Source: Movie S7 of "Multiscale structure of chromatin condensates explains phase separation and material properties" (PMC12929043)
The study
The authors build chromatin in the test tube, as arrays of 12 nucleosomes (human histone octamers on repeated Widom 601 DNA) joined by DNA linkers of either 25 or 30 base pairs. They use cryo-electron tomography, simulations and light microscopy to ask how linker length relates to the structure and physical properties of the condensates these arrays form.

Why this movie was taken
It shows representative fluorescence recordings used for particle tracking microrheology, in which the motion of beads embedded in a material is followed to estimate its viscous and elastic properties. No living cells are filmed. Two panels are side by side: 25 bp chromatin on the left, 30 bp chromatin on the right, as labelled. Fluorescent beads are green; the chromatin condensate is red. Scale bar 1 µm in each panel. No clock is printed, and the frame interval and bead size are not given in the material available; the file has 152 frames.

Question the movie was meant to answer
How do beads move inside each type of condensate, and does their motion differ between the two linker lengths?

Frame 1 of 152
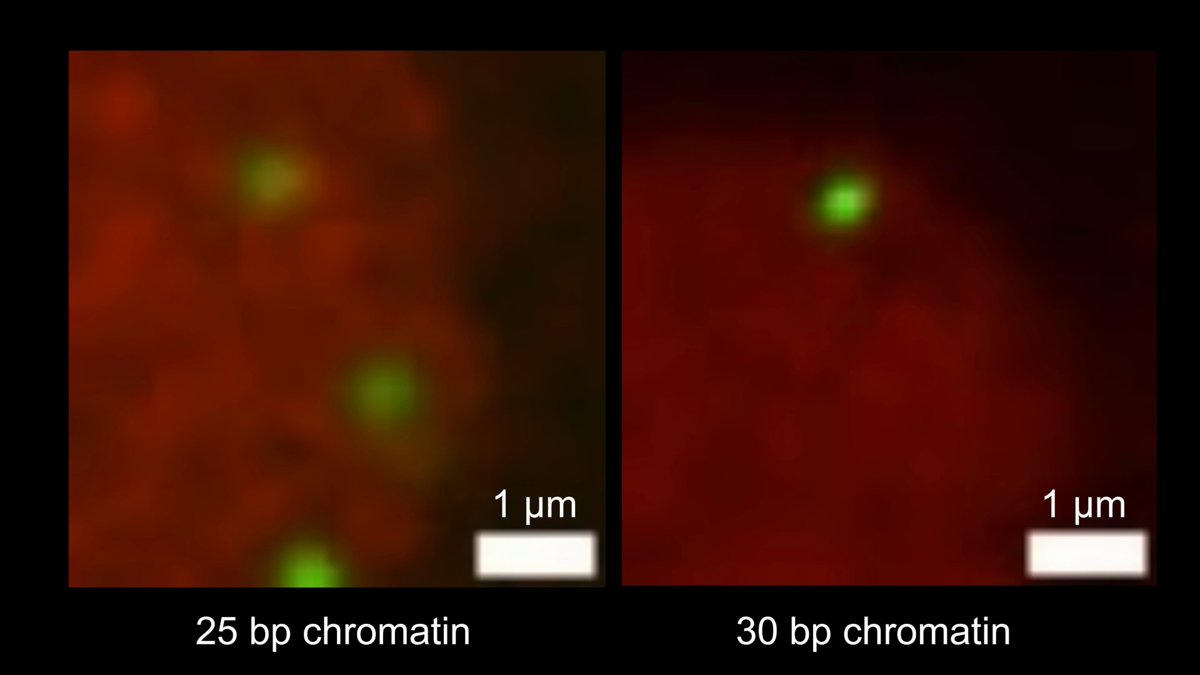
Each condensate is a dense network of 12-nucleosome arrays held together by many weak contacts, with no cell and presumably no ATP-driven motors to stir it. From other work, positively charged histone tails, especially that of H4, bridge to DNA and to the acidic patch of neighbouring nucleosomes. When these contacts form between arrays and keep breaking and reforming, the material can flow; the more numerous or longer-lived they are, the more it resists.

Five extra base pairs, about half a helical turn, rotate each nucleosome relative to the next. This probably changes how nucleosomes stack within an array and how many surfaces remain free to bind other arrays. The beads probe the consequence: thermal collisions push them, and the network's viscosity and elasticity limit how far they wander.

At the start, both chromatins are already condensed, with chromatin signal filling each body and falling off at its boundary. The 25 bp condensate holds three beads, two of them dimmer, perhaps because they lie out of focus. The 30 bp condensate shows a smooth, curved edge, consistent with surface tension rounding it, and one bead just inside its rim, where its surroundings may differ from the bulk. One frame cannot yet reveal mobility.

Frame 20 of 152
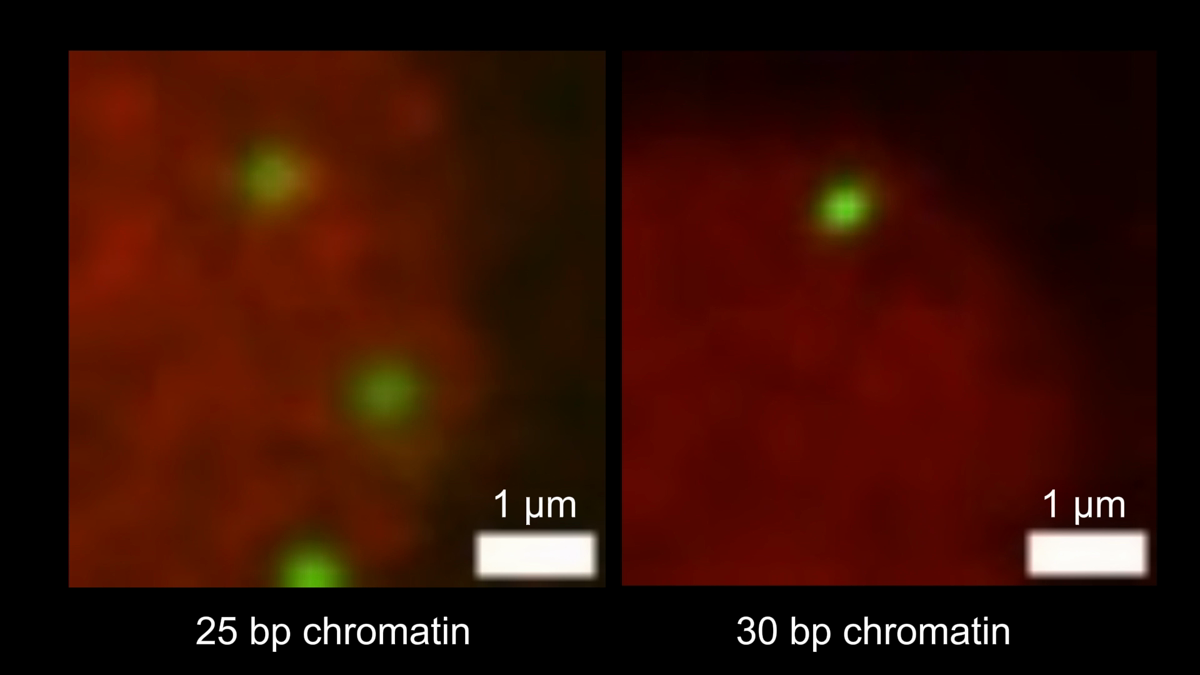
The 30 bp network lets its bead shift by about 50 nm, inward from the rim and partly along it, mostly in the first half of the interval; the bead then jitters by some 10 nm about its new position. Thermal pushes probably move it as inter-array contacts around it break and reform, but one short step cannot distinguish viscous diffusion from rattling in an elastic cage.

The 25 bp network keeps its beads in formation. They jump up to 30-40 nm toward and away from the condensate edge between frames, but in step, and the spacing of the two whole beads holds to about 10 nm. A shared shake that reverses from frame to frame is probably stage or image vibration, and beneath it the beads have hardly moved. The chromatin image does not share this shake, so it is probably a still picture shown beneath the beads; its unchanged edge and patches cannot report drift, flow or mixing. The beads alone fit a more resistant 25 bp network, tentatively: there is a single 30 bp bead, it sits near a boundary, and bead size and frame timing are unknown.

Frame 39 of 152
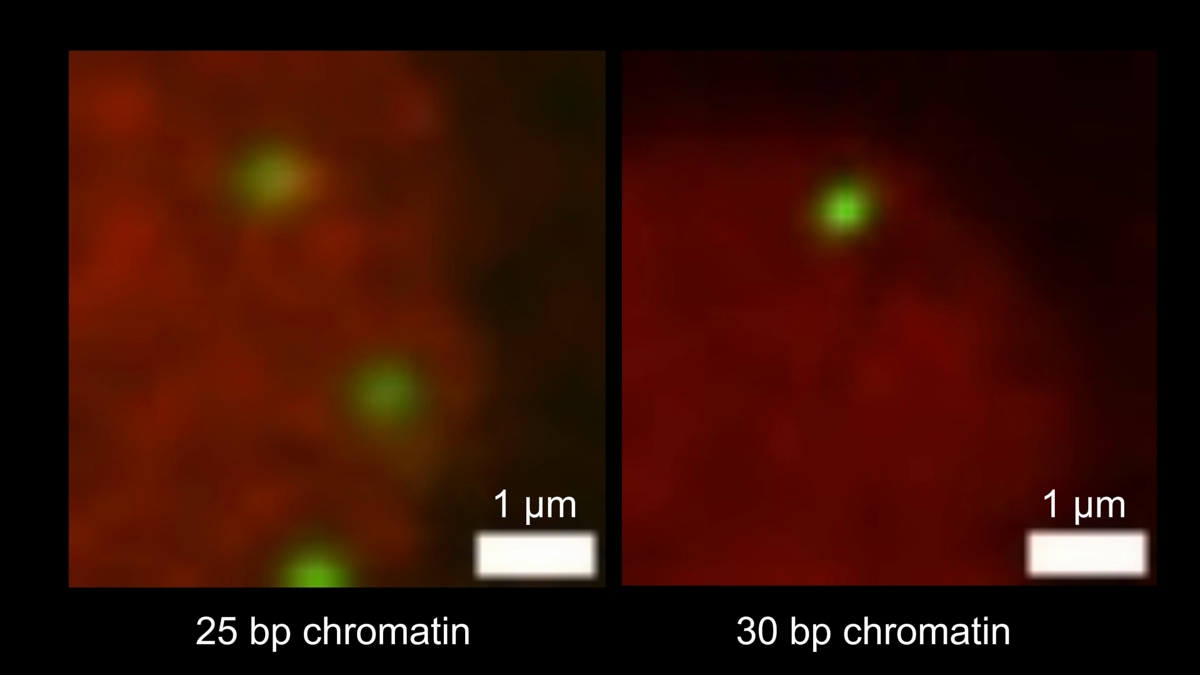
Both networks hold their beads nearly in place over this interval, and the difference between the two linker lengths narrows. The 30 bp chromatin lets its bead settle only about 15-25 nm further inward, early in the interval, after which the bead merely jitters. The bead has not returned toward its starting point near the rim, which hints at local rearrangement of array contacts, although a soft elastic network that relaxes slowly could look the same.

In 25 bp chromatin, the two whole beads keep their spacing while all three continue their shared back-and-forth shake. The bead cut by the field border seems to lean toward the condensate's edge in some later frames, but its neighbours lean the same way in several of them. What remains is only about 10-15 nm, too little to trust with half the bead hidden, so it gives no sound evidence that resistance varies within the 25 bp network.

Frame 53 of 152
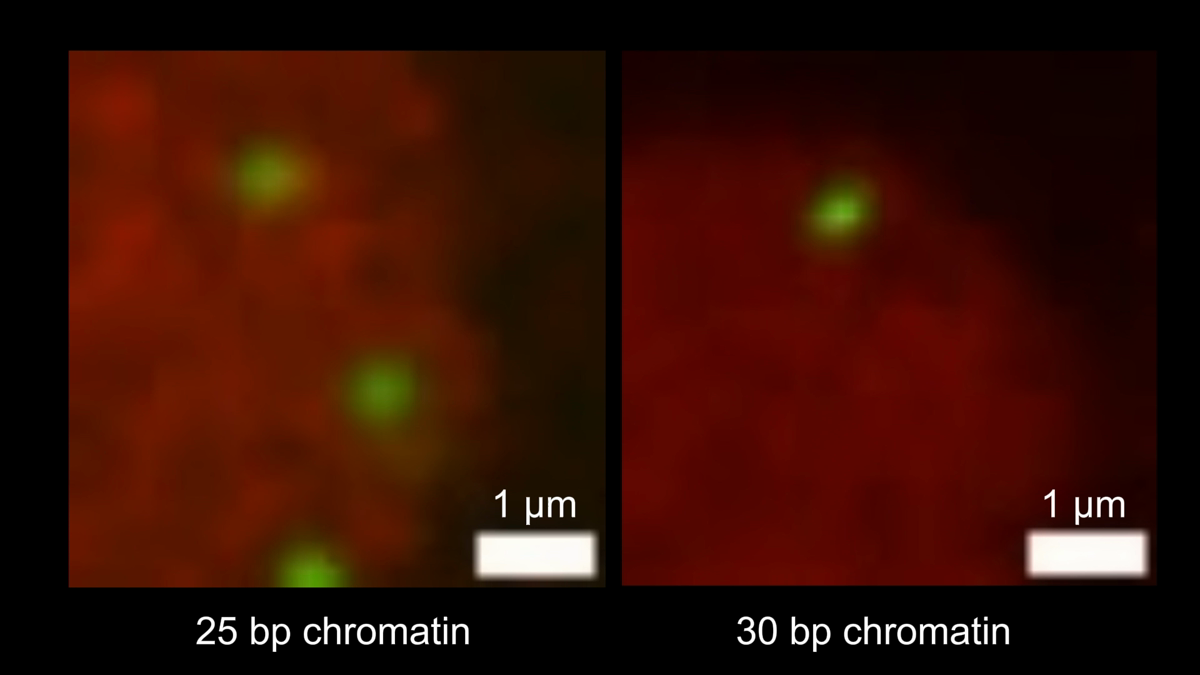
The 30 bp network again lets its bead shift inward from the rim, by roughly 25-30 nm late in the interval. This is a third shift in the same direction with no visible return, which favors slow yielding of the array contacts around the bead over rattling in a fixed cage. Chance, slow elastic recovery near the rim, or drift of the whole sample could still produce it, since this panel has no second bead to compare. The bead also dims by about a fifth over the last several frames, probably because it moves slightly out of focus.

In 25 bp chromatin, the two whole beads again jump back and forth together by up to 20-30 nm, with no lasting change of position once that shake is averaged out. Independent thermal pushes would not keep them in step, so this is probably stage or image vibration. Their spacing holds to about 10 nm, which is consistent with little local rearrangement of the array contacts between them.

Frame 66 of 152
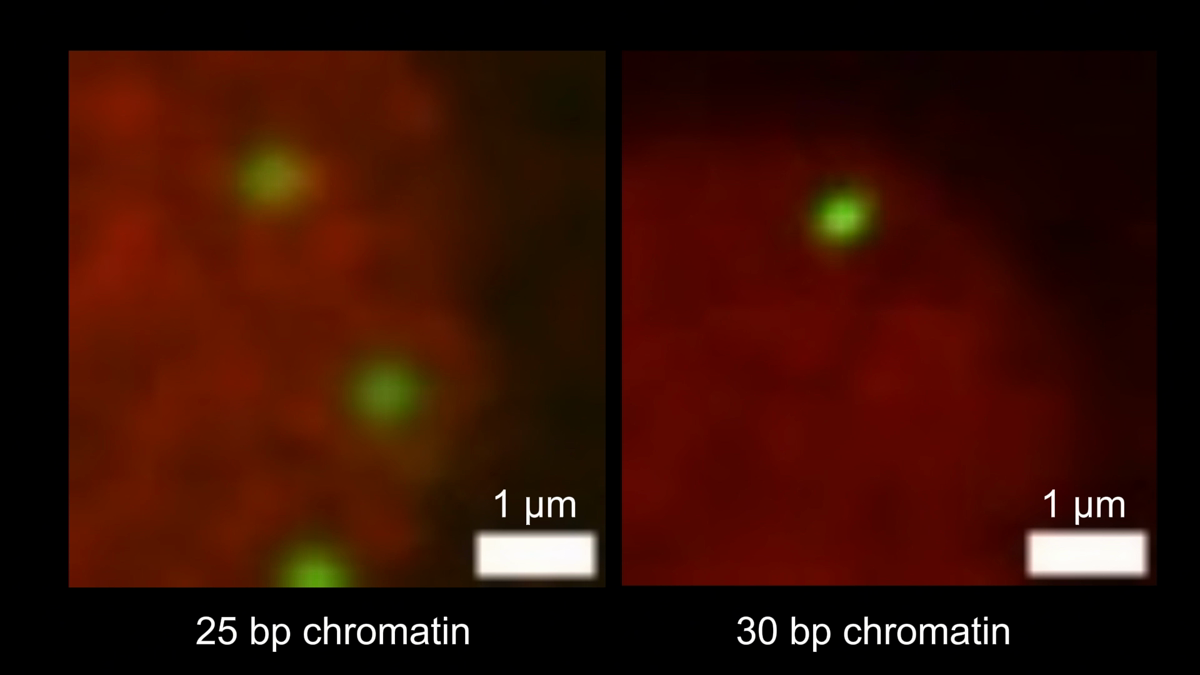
The 30 bp network lets its bead sink further inward from the rim, by about 45 nm, mostly in the second half of the interval and quicker than the earlier steps. During that step the bead also swings some 40-60 nm sideways and comes back. This is a fourth inward step with no lasting return, so slow yielding of array contacts around the bead remains a better reading than a fixed elastic cage. It is still one bead near a boundary, where slow relaxation or sample drift could bias its path. The bead brightens again before most of this step, which suggests it has come back toward focus, so its earlier dimming was probably a reversible axial excursion rather than a steady departure.

The 25 bp beads keep shaking together by 20-40 nm without settling anywhere new, and the spacing of the whole beads holds to about 10 nm. The array contacts between them therefore show little rearrangement.

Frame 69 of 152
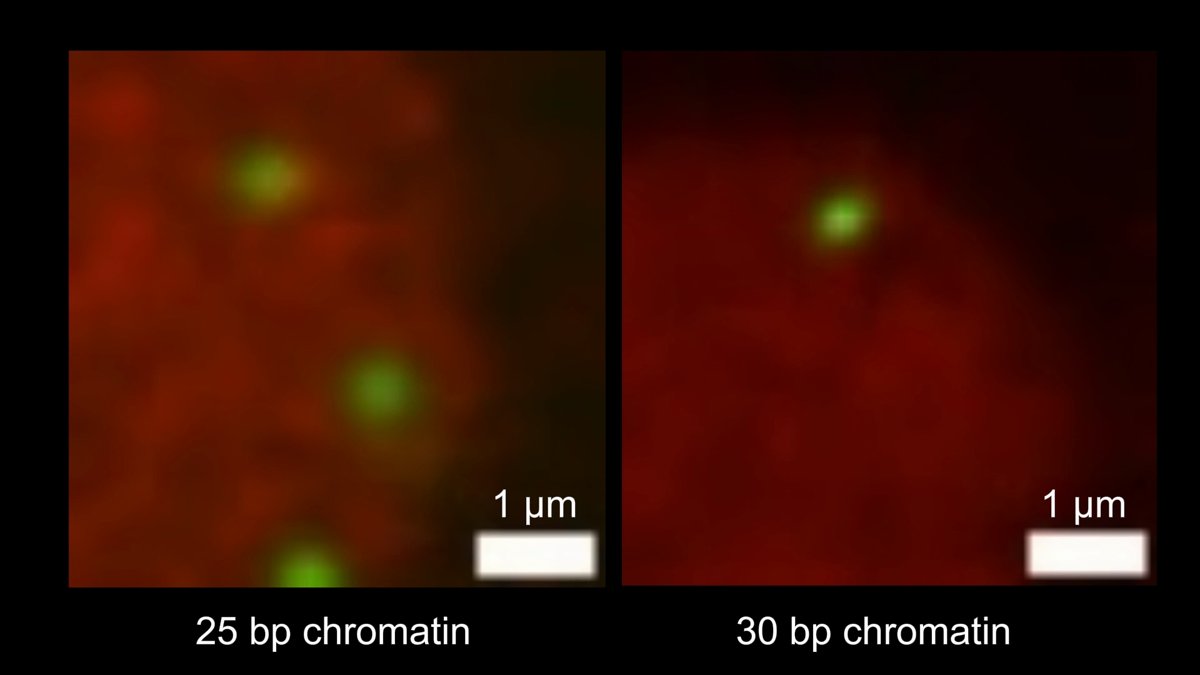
The 25 bp network keeps its beads in formation through these few frames. They hold together, then all jump 40-50 nm away from the condensate edge in the last frame. A jump this abrupt and shared, of the same size as the frame-to-frame shake seen throughout, is more likely stage or image vibration than flow of the chromatin. The spacing of the whole beads stays within about 20 nm of its mean, so the array contacts around them show no clear rearrangement, and only motion of the beads relative to each other would report the network's resistance.

The 30 bp bead stays nearly in place, about 10 nm further inward and dimmer at the end, which is within its usual jitter and focus changes. With no second bead, shared motion cannot be subtracted there, so my slow-yielding reading is less secure than the 25 bp comparison and gains nothing here.

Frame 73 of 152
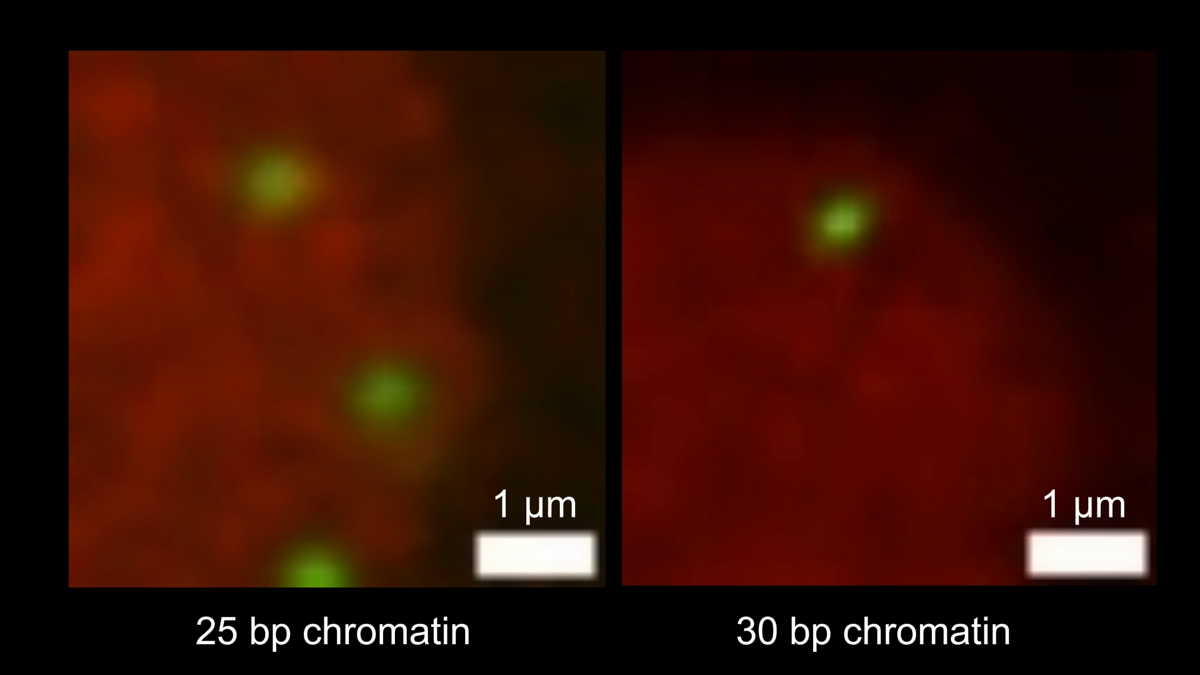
The 25 bp network again keeps its beads in formation while they jump together, first back toward the condensate edge and then further toward it in the last frame, some 70-80 nm between the two extremes. The spacing of the whole beads stays within about 25 nm of its mean, so the array contacts between them show no measurable yielding. Single-frame reversals shared by every bead fit stage or image vibration better than independent thermal diffusion, and they leave no sign of the lag expected if the condensate were swaying as a slow elastic body.

The 30 bp network lets its bead move about 30-35 nm further inward, mostly one frame before the end, and the bead keeps that position in the last frame. This exceeds its usual jitter of about 10 nm, so it probably is another small step in the same direction. Because shared motion clearly occurs in the 25 bp recording, unrecognized drift could still contribute to the lone 30 bp bead's path, and its raw displacement should not be read directly as greater fluidity.

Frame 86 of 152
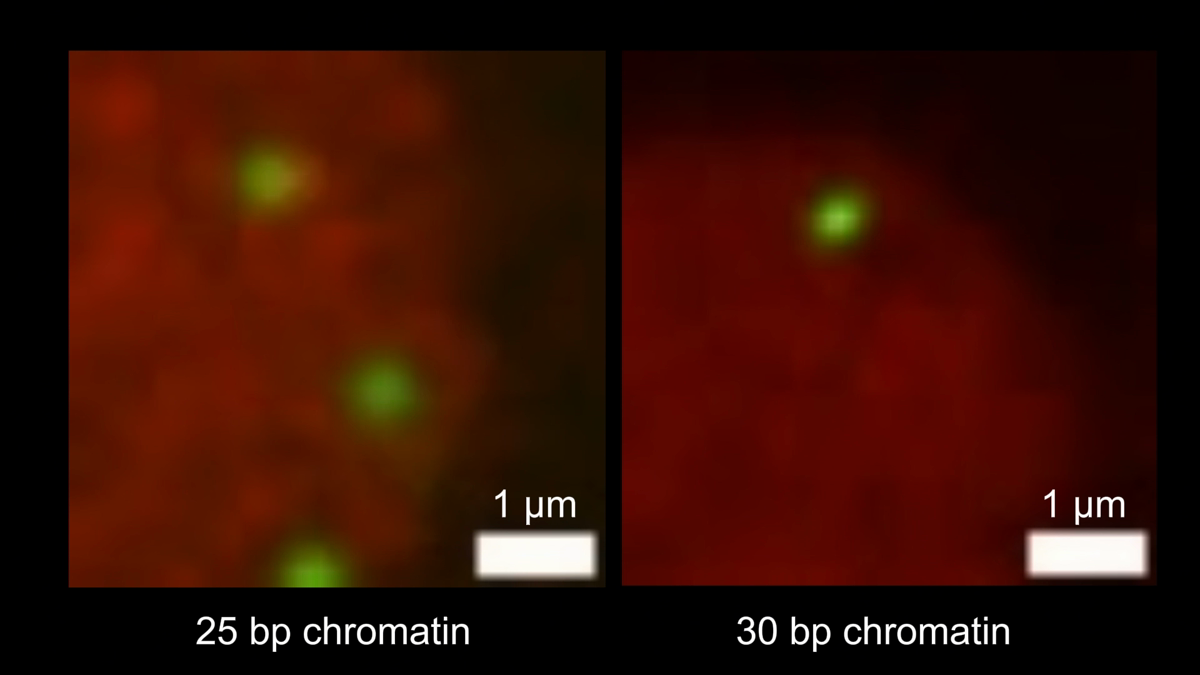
The 30 bp network first lets its bead go a little deeper, another 15-20 nm by about frame 80, where it lies nearly 200 nm from its starting point. The bead then turns: over frames 82-86 it steps about 50 nm, mostly along the curved rim with an outward component, and ends brighter, consistent with better focus. Because this undoes part of the inward drift, my slow-yielding reading weakens. Thermal diffusion, elastic recoil of the surrounding chromatin, or unrecognized sample drift could each produce such a turn.

The 25 bp network again holds its beads in formation beneath the shared shake, with nearly unchanged spacing, so contacts between arrays show no clear local rearrangement. A slower change is now apparent: since the start the two whole beads have brightened by roughly a fifth while the brighter, cut-off bead has dimmed by about as much. Opposite changes rule out simple bleaching. Beads lying at different depths would do this if the condensate or the focal plane drifted slowly along the optical axis.

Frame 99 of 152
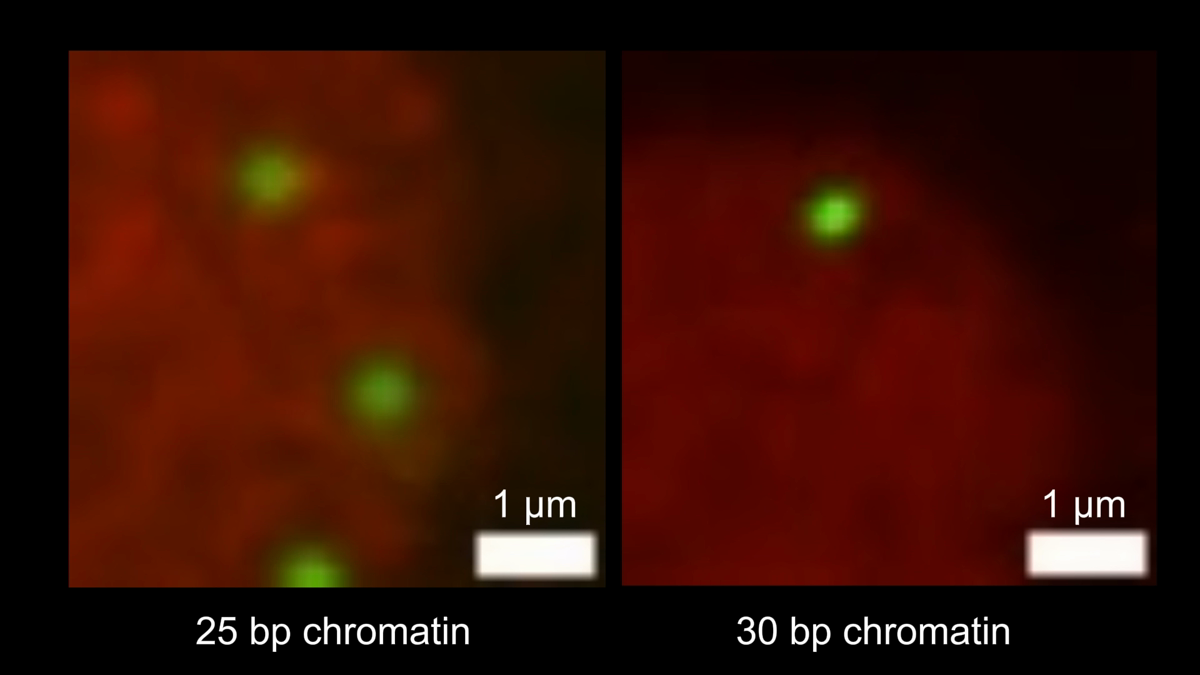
The 30 bp network lets its bead drift another 40-50 nm, outward toward the rim and at least as much along it, in small steps mostly during the second half of the interval. The bead also brightens, so it has probably moved closer to focus. This second move away from its deepest point further weakens my slow-yielding reading: without a driving force, exchanging contacts would let the bead wander in either direction, and a soft elastic network could also carry it back as it recovers. Either process, or unrecognized drift, remains possible with one bead near a boundary.

The 25 bp network lets the beads do little beyond the shared shake, which continues at 20-30 nm. The spacing of the whole beads holds to about 10 nm, so they show almost no independent wandering, which agrees with strongly confining array contacts. The interval favors greater bead mobility in 30 bp chromatin, but bead size and frame timing are unknown, so it cannot establish a difference in viscosity.

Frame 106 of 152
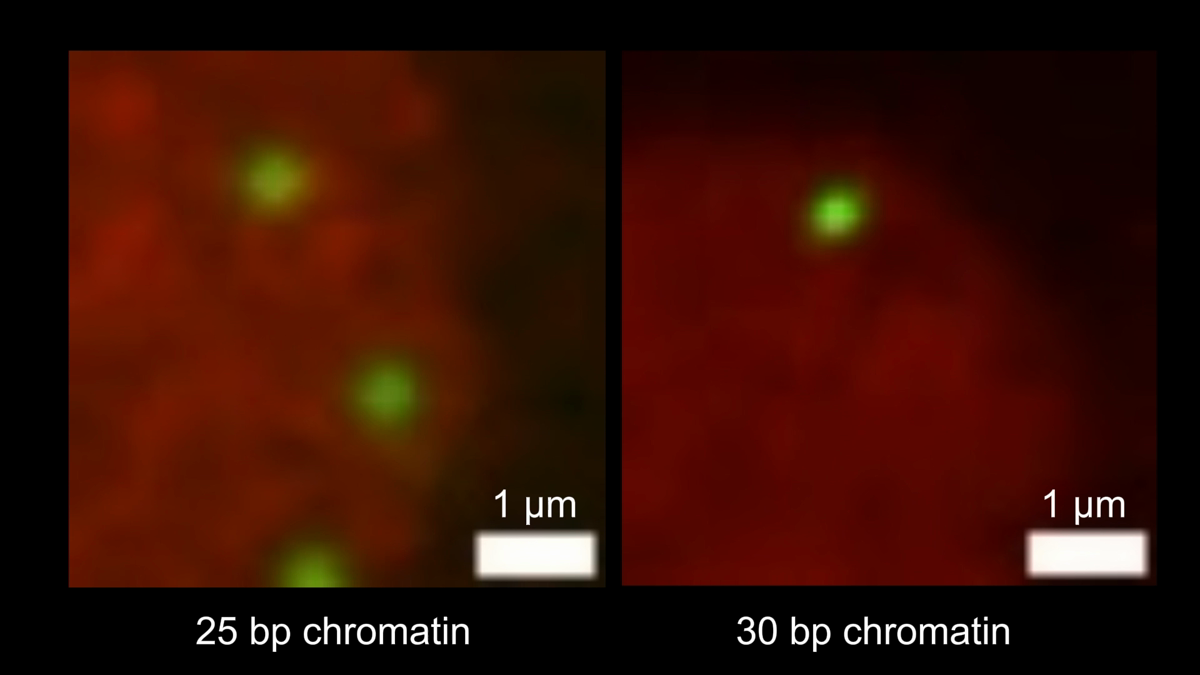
The 30 bp network holds its bead nearly still over these few frames. Any shift is about 15-20 nm, close to the usual jitter, so the outward drift of the last interval has slowed to little or nothing. A pause this short fits both a random thermal walk through slowly exchanging array contacts and a bead settling in a soft elastic cage, so it doesn't separate the two.

The 25 bp network keeps its two whole beads in formation. Both jump about 30-40 nm toward the condensate edge in the last frame, with the cut-off bead following by less, but its hidden half makes its centre unreliable. One shared frame of this size belongs to the continuing shake, so it is more likely stage or image vibration than local yielding of array contacts. The spacing of the whole beads stays nearly unchanged, so the 25 bp contacts still confine their beads relative to each other, while the pause in the 30 bp bead adds nothing to its apparent mobility.

